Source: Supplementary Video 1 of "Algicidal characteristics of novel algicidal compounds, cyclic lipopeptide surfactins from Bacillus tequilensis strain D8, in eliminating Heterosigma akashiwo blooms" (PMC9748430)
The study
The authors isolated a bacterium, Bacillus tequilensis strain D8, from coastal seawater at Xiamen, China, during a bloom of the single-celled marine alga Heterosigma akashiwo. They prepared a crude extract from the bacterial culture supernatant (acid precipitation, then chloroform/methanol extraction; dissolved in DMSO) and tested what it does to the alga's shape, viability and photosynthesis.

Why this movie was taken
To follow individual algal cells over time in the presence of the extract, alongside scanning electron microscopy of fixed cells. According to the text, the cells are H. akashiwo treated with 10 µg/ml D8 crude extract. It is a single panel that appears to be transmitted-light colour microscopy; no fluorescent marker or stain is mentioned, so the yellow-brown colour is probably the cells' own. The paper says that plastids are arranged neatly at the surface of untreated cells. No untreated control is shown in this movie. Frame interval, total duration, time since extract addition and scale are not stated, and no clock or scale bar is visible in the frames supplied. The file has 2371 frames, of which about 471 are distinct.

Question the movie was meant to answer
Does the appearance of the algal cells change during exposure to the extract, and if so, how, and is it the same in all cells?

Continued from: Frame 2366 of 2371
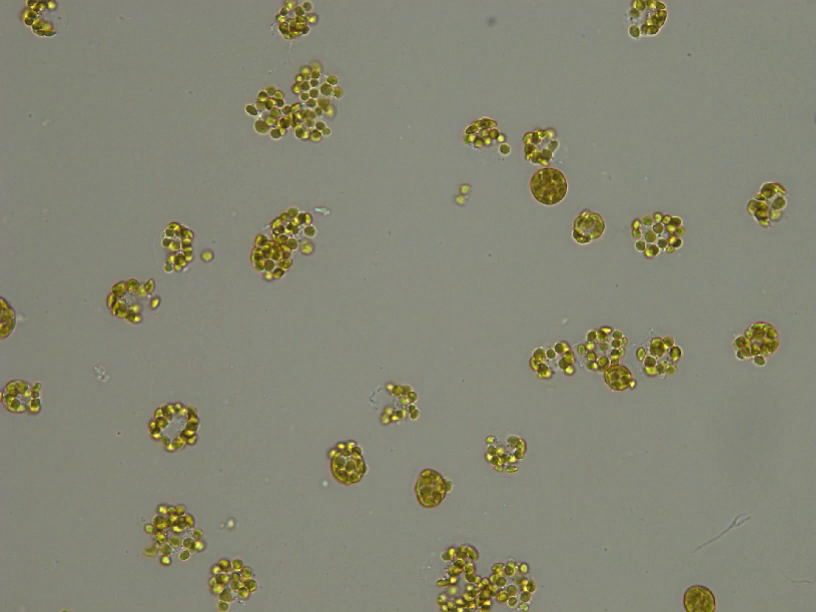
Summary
*Heterosigma akashiwo* has no rigid wall, so its plasma membrane, surface coat and cortex must hold the cell's shape and its peripheral plastids. In this treated population that organisation fails cell by cell. At frame 1 most cells are compact, some are lumpy and one is already open. By frame 256 plastids bulge separately from many cells, the pale-centred cell has become a loose ring, and the upper-right-edge cell has opened.

By frame 791 many cells are plastid clusters, and several have opened onto pale granular material, probably residual cytoplasm. Gradual loosening often precedes a quicker opening: the cell above the lower-left cluster does this between frames 1036 and 1286, the upper-left edge cell by 1586 and the bottom-edge cell by 1886. Focal weakening of the membrane or cortex, then rupture, would explain this, perhaps with osmotic swelling; the movie does not identify the extract's target. Change is fastest in about the first 500 frames and then slows roughly tenfold. At the end about 25 of some 34 cells are open or loose clusters, most plastids are still coloured, and two fully or mostly visible cells are still smooth. Real times are unknown.

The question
The movie answers clearly that cells change, and that they do not all change alike. Between frames 1 and 256 smooth outlines become knobbly; by 791 and 1586 many cells have loosened or opened, and frame 2366 shows the range of outcomes. The large round cell and the one near the lower right edge stay smooth, the far-right cell and the lower cell of the centre-left pair keep a rounded body with bulging plastids, and others are open clusters. Cells also start at different frames.

It answers only partly whether the extract is the cause. There is no untreated control or known exposure time, and some cells were damaged at frame 1. Outline alone cannot show viability.

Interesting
First, some cells pass through a rounded, apparently sealed stage with plastids bulging outside it. The far-right cell keeps it from about frame 591 to the end, whereas the cell above the lower-left cluster opens after frame 1036 and the small cell right of the pale-centred one after 1886. Membrane may reseal or swell before rupturing. I am fairly sure of the sequence but unsure of the cause. A membrane dye, a dead-cell stain and added osmolyte could test this.

Second, plastids stay clustered and coloured long after cells open, and many look rounder. In other work, pore-forming peptides lysed this alga within 2 minutes, and in a related raphidophyte the plastids lost their colour as they lysed (PMC3202551), so damage here looks gentler on plastids. Cytoplasm or surface coat may tether them, and their envelopes may outlast the plasma membrane. Persistence is clear; rounding could be discs seen face-on. Coat staining, electron microscopy and chlorophyll fluorescence could test tethering, envelope integrity and photosynthetic function.

Third, the large round cell stays smooth and keeps its size beside a neighbour that breaks down. Membrane composition, cell-cycle stage or a resting state might protect it, or it may already be dead. The difference is certain, its basis a guess. Viability and DNA staining of synchronised, treated and control cultures could separate these.

